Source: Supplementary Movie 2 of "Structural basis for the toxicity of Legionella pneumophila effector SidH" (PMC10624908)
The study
The authors determine the structure of SidH, a very large protein that the bacterium Legionella pneumophila secretes into its host cells, and test in human cells and in amoeba infections what SidH and its mutants do.

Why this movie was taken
It is one of three live-imaging movies of human HEK293T cells: non-transfected control cells, cells transfected with wild-type SidH (this movie), and cells transfected with a SidH carrying three point mutations. Cells were plated in a 384-well plate together with the transfection mix, incubated for 24 h, then imaged in an IncuCyte S3. Single panel: grey is phase contrast, used to follow cell confluence; green is GFP fluorescence (the SidH construct is probably GFP-tagged, but this is not stated for this assay). The printed clock runs from 0d 0h to 3d 0h; the methods give one image every 2 h, though the file has 32 frames, so the exact frame spacing is unsure. Field 1.75 x 1.29 mm; scale bar 400 µm.

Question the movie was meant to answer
How do the number, coverage and appearance of the cells, and the GFP signal, change over three days after transfection with wild-type SidH?

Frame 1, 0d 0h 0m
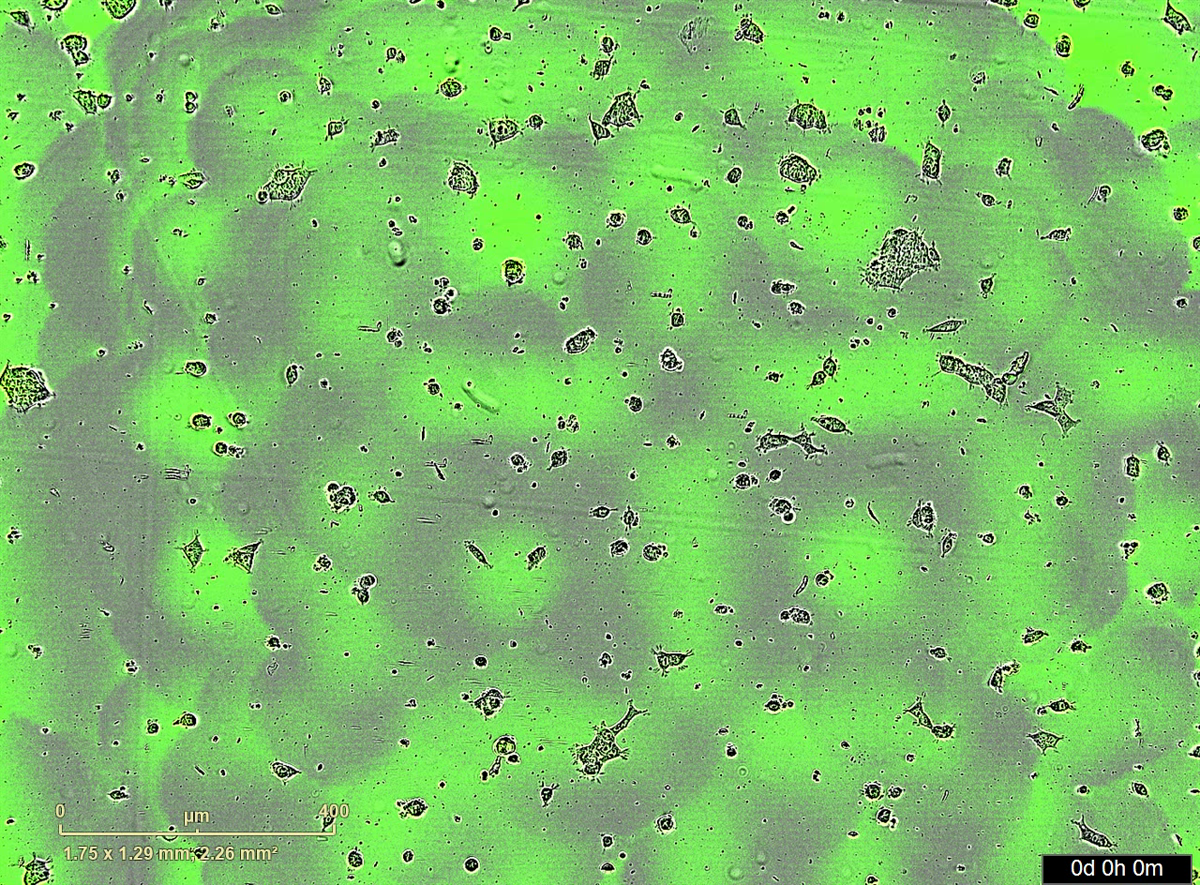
HEK293T cells are an adherent human kidney line that normally spreads on the plate, divides roughly once a day and grows as islands that merge into a sheet. Here they were transfected with DNA encoding wild-type SidH, so they make the protein themselves, without *Legionella*. During infection, the bacterium injects such effectors into its host. In other work a second effector, LubX, tags SidH for destruction late in infection, and bacteria lacking LubX kill flies faster unless SidH is removed too (PMC2996335), so SidH left unchecked probably harms host cells; how it would do so cannot be seen here. The movie tests whether cells carrying SidH can still spread, divide and cover the surface.

At clock zero, about 24 h after plating with the transfection mix, the population is sparse, with roughly 6-7% of the surface covered, about the same as in the non-transfected control. Some cells have attached and spread, forming small flat islands or spindle shapes with short, spiky protrusions. Many others are single, small and rounded, with dark granular or beaded outlines. These could be poorly attached, dividing, stressed by transfection or already dying, and one frame cannot separate these options. Small bodies between them are probably cell fragments or transfection precipitate.

The GFP channel mostly shows broad patches that ignore cell borders and also appear in the control without GFP, so they are background and cannot yet report SidH expression. Because the control starts equally sparse, low cover at this point is no sign of toxicity.

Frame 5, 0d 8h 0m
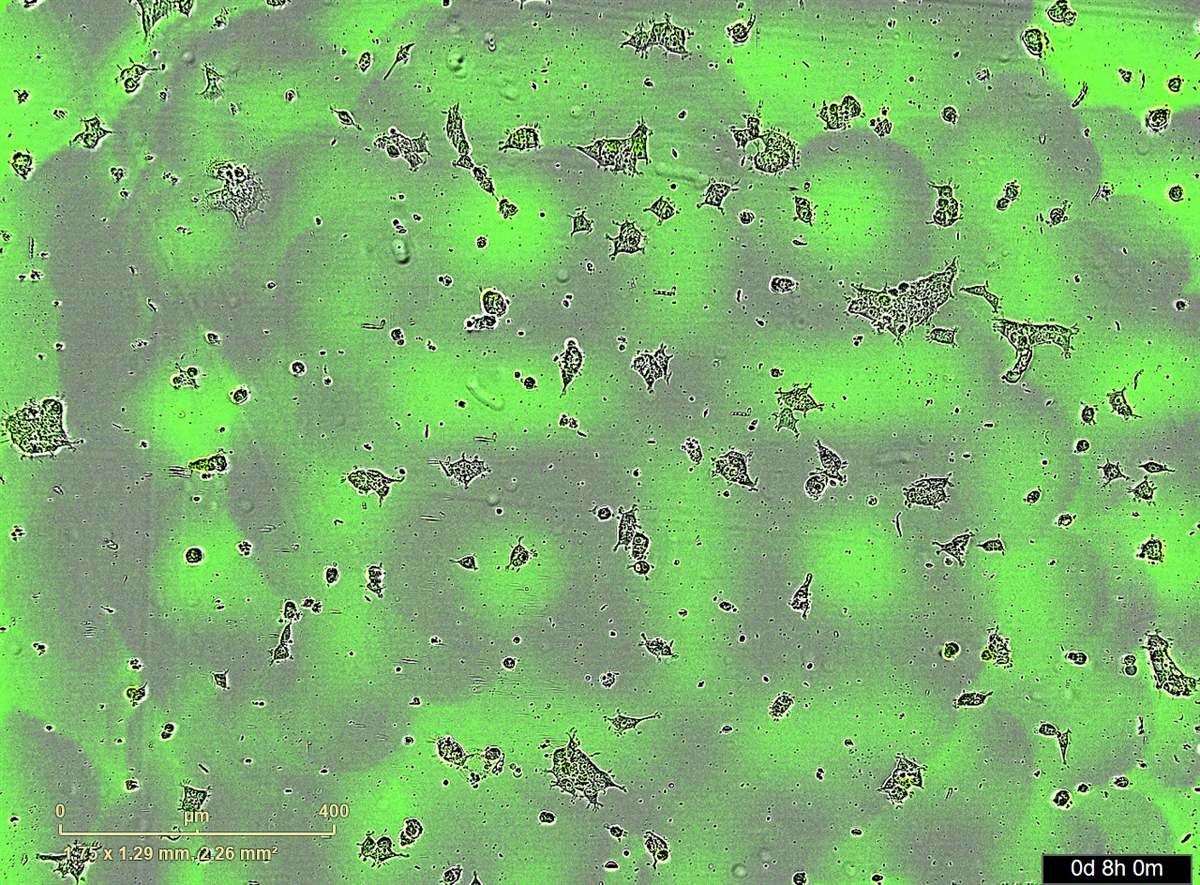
The surviving cells are still spreading, crawling and joining neighbours, so wild-type SidH has not shut down the population. The large island repeatedly remodels its edge, compacting at 6 h and stretching out protrusions by 8 h. A nearby group contracts away from an elongated cell at 2 h, spreads again while migrating tens of micrometres, and touches that cell once more by 8 h. This needs working actin, adhesions and energy supply, probably in cells with little or no SidH, or not yet affected by it.

More cells now sit in spread, spiky clusters, and cover rises only modestly. Rounded doublets suggest some division, but aggregation could also enlarge clusters, and 2 h sampling cannot settle which. Other cells remain small and round, probably dying or poorly attached.

A few cells and islands carry compact GFP signal distinct from the background, consistent with expression in a minority. Its link to SidH and to rounding remains unproven.

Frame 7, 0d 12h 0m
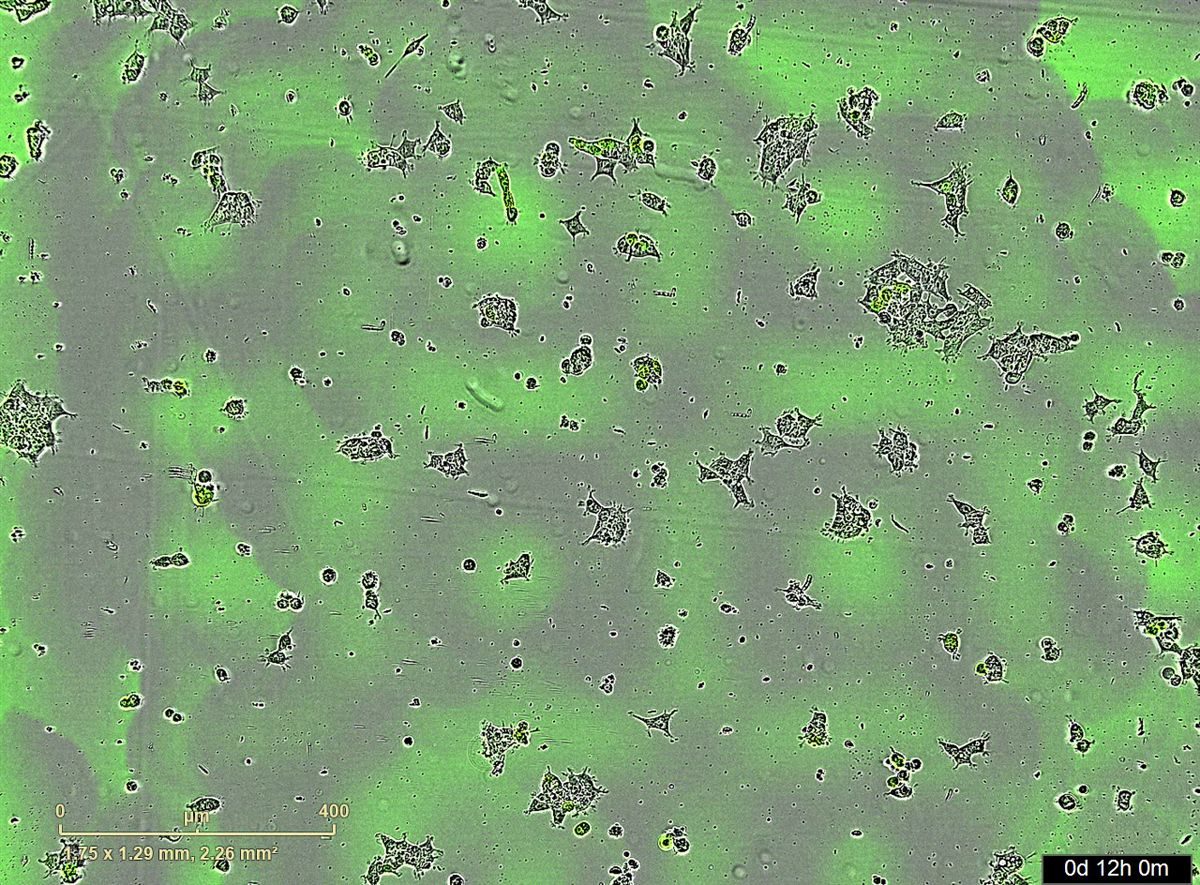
A minority of cells now carries clear GFP, and several of them are still spread and attached, so reporter expression does not immediately make these cells round up. In the large island, signal grows from a single spot at 8 h to several neighbouring cells at 10 h and stays strong at 12 h. The fading background improves contrast, but these cells have probably accumulated reporter, or divided and shared it. Making GFP requires translation, so if it is fused to SidH, protein synthesis has not been fully blocked, at least until recently.

The island rounds out by 10 h, then flattens into a looser sheet with internal gaps and reaches a small cell beside it. Its dim cells probably do much of this spreading. The neighbouring group extends toward another cell at 10 h and is compact again by 12 h.

Other GFP-positive cells are round or clumped, as are many dim ones, so a link between SidH and rounding remains open. Cover still rises only modestly, and growth cannot be separated from spreading and merging.

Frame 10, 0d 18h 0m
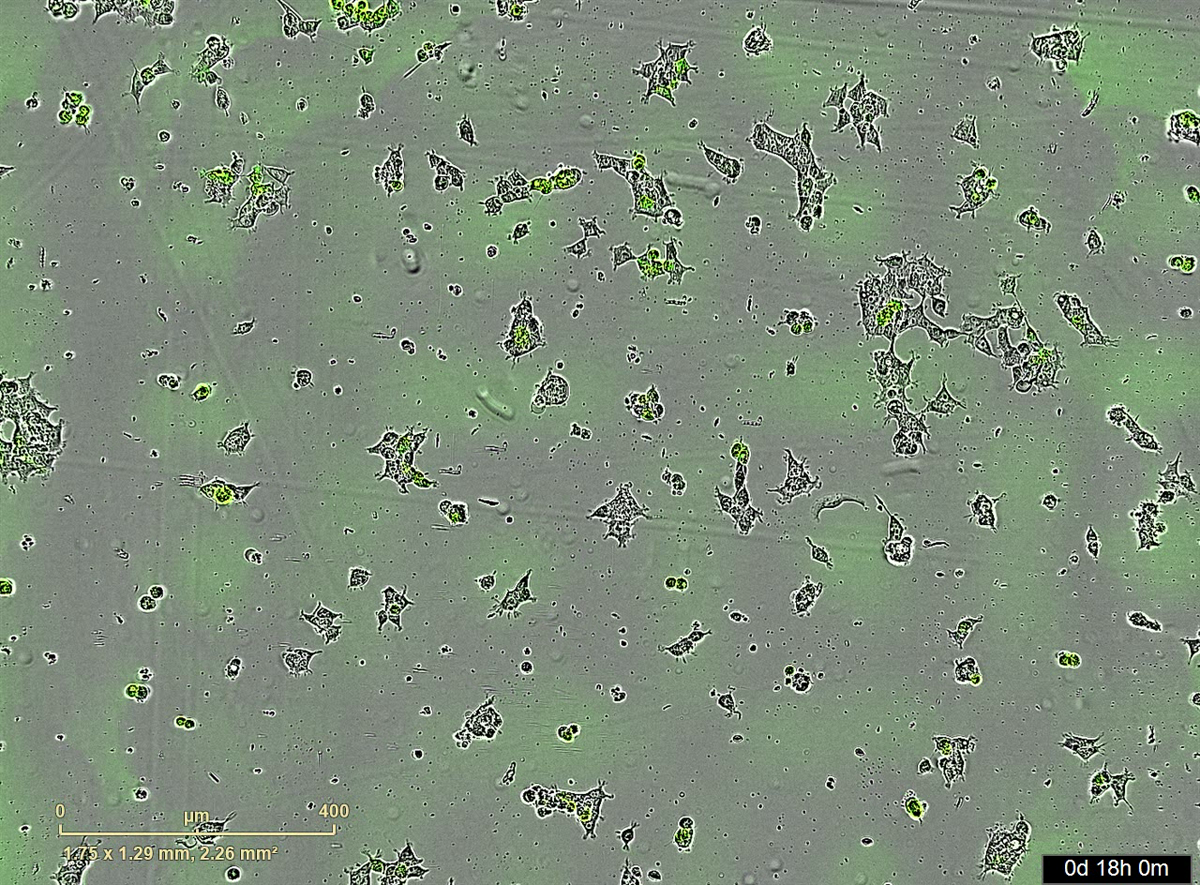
The cells are still actively migrating, and the large island is opening into a branched network. A gap widens inside it by 14 h. By 16 h an arm has reached a small group that was already there, and by 18 h other cells join the GFP-positive neighbouring group while a thin strand still links them to the island. Much of this enlargement is therefore merging and rearrangement, not proof of division. Non-transfected cells in the companion control open into similar gapped, branched islands, so this looseness is ordinary for these cells and need not reflect SidH; crawling cells probably pull such sheets into chains.

GFP-positive cells differ in fate. One that was round at 12 h spreads by 14 h and is stretched out at 18 h, so rounding can be reversible. A spread one near the island instead appears to retract into a compact cluster with rounded cells. A GFP-positive round doublet stays round throughout, too long for ordinary mitosis, suggesting poor attachment or stress. More cells now show GFP, though the fading background helps reveal them. Toxicity linked to expression is possible but not yet separable from transfection stress.

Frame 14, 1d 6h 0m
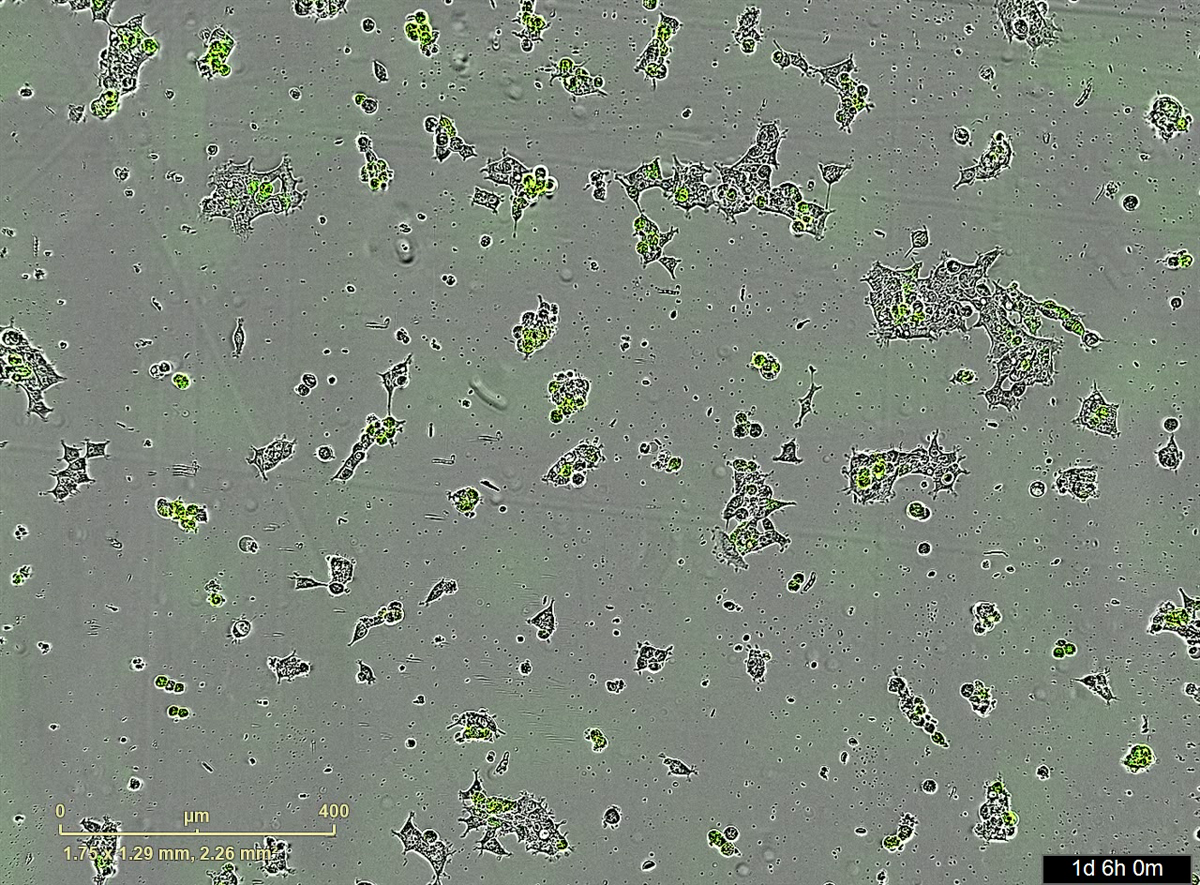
The population remains motile but still covers only about 13% of the plate after 30 h, less than half of what non-transfected cells reach from the same start in the companion control. In the branched network, the lower arm has separated by 1d 0h and survives as its own island. The remaining bridge then thickens, and by 1d 4h its cells have closed most of the gaps into a sheet. A partly GFP-positive chain docks onto that sheet by 1d 2h, and a thread to a trailing cell is lost by 1d 4h. Such joining explains much of the island growth, though division may contribute.

GFP now occupies more cell area without a clear rise in brightness, so the number of visible expressors is growing; the display scaling could hide a change in level per cell. Positive cells within sheets often stay flat, but others contract: left of the field's centre, a positive group bunches up by 1d 0h, sends out a thin process at 1d 2h, then sits as a clump of round, positive cells by 1d 4h. In the detached island, the bright cells bulge and round up by 1d 6h while dim neighbours stay spread. This fits, but does not prove, dose-dependent SidH toxicity weakening adhesion. Persistently round positive doublets remain attached, so they have not been shown to die.

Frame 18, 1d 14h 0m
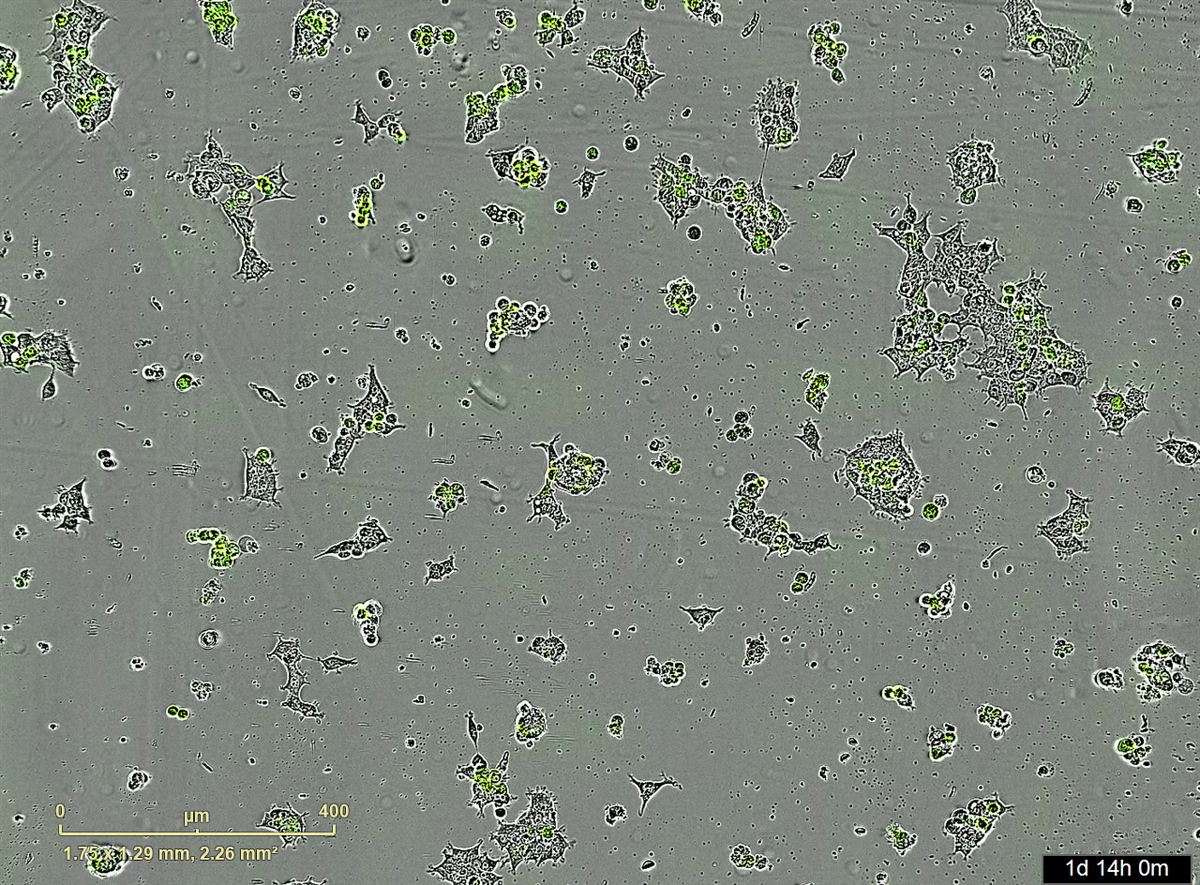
The cells are still crawling and reshaping their islands at 38 h, but cover rises only modestly, with no sign of the population closing into a sheet. The large island absorbs its docked GFP-positive chain: the chain shortens and rounds by 1d 10h, and by 1d 12h its former site is part of a broad, partly positive sheet. Gaps then open on the opposite side, probably as cells pull apart.

Rounding again proves partly reversible. The neighbouring island below contracts into a mound by 1d 10h, then re-spreads into a disc, with positive cells in the middle and dim cells forming much of the rim. This weakens my earlier reading of its bulging as toxicity; the dim cells may be doing most of the spreading.

Other cells fare worse. A lone positive cell above the large island retracts its processes and rounds by 1d 12h, and many isolated positive clumps stay round. This fits poorer adhesion with SidH expression, but neither death nor its cause is shown.

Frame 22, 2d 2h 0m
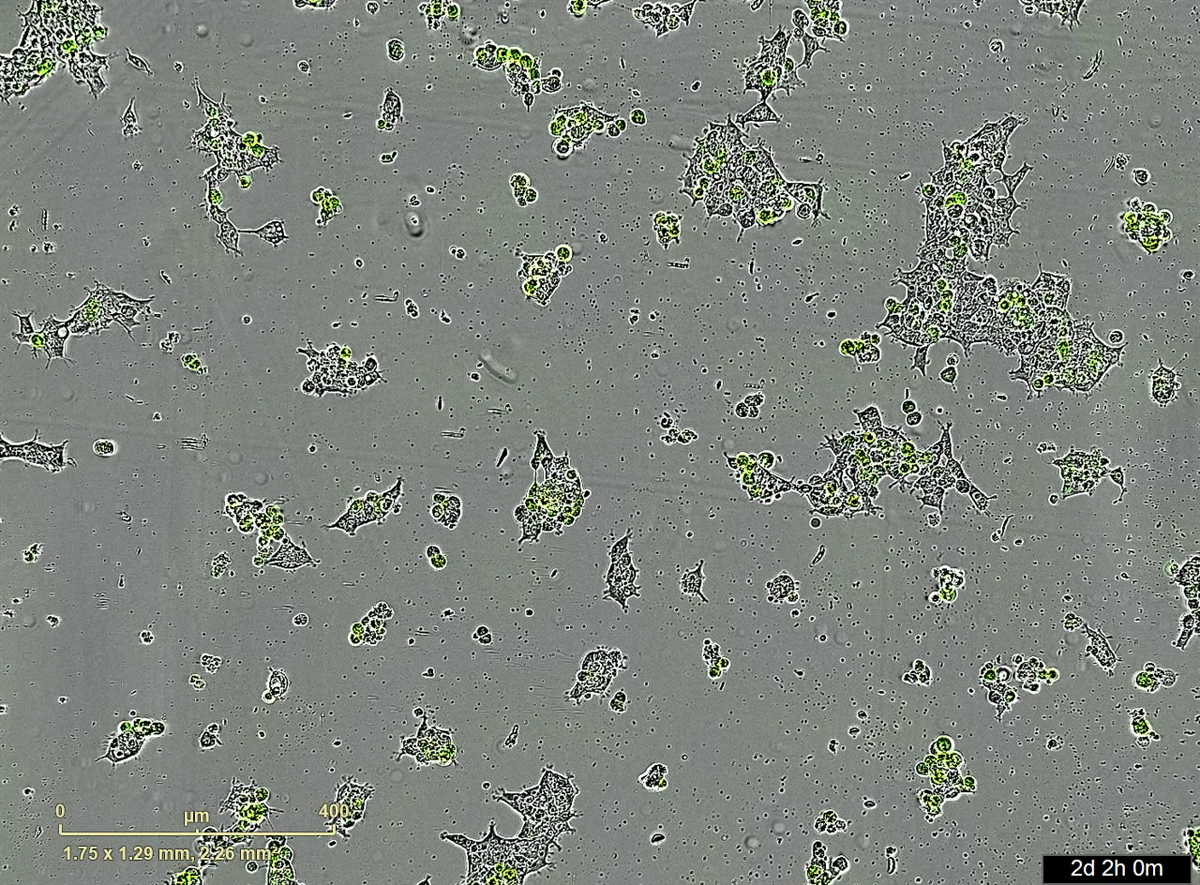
The islands are growing mainly by joining, and the dim cells still crawl well at 50 h. The large island reaches the small group at its lower right by 1d 16h, and that thin link has become a broad lobe by 2d 2h. It has fused with the group above by 2d 0h, while its internal gaps close, so the earlier opening was temporary. The disc-shaped island below stretches out by 1d 18h and has joined the neighbouring chain by 2d 0h. A string of cells then almost links it to the large island, but breaks by 2d 2h, leaving rounded cells between them.

GFP-positive cells persist inside these sheets, many of them rounded among flat, dim neighbours, which probably carry them along. By contrast, the isolated positive group near the right edge loses its spiky protrusions and becomes a cluster of spheres. This fits weakened adhesion in expressing cells, but the cells remain attached. Division is likely in the sheets, yet most of the plate is still bare, consistent with limited net growth.

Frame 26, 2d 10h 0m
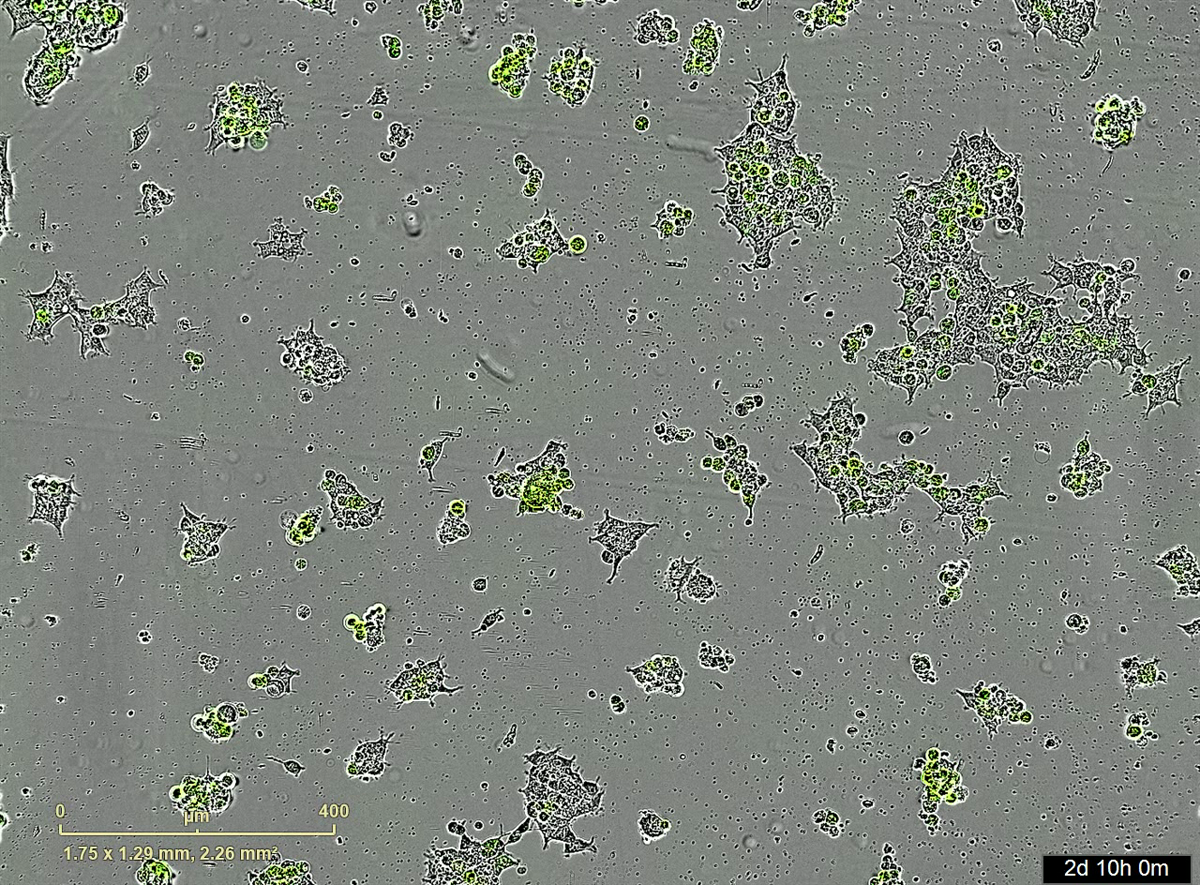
The cells are still trading neighbours rather than closing into a sheet, so joining at 58 h often proves temporary. In the large island, a lower lobe is drawn out until only strands hold it by 2d 6h. It touches a GFP-positive clump, loses it by 2d 8h, then broadens its own attachment. A second gap opens in the island's right half and breaks through the rim by 2d 10h. The island below loses its thread to the positive group on its left and thins into a curved chain, probably as crawling cells pull against weak junctions.

GFP-positive cells persist in these sheets, often rounded among flat, dim neighbours. The isolated cluster of positive spheres near the right edge stays rounded yet shifts roughly 100 µm between 2d 6h and 2d 8h. That is fast for crawling, so it is probably loosely held and slid or was dragged, supporting weakened adhesion without showing death. Most of the plate remains bare, so any division adds little net cover.

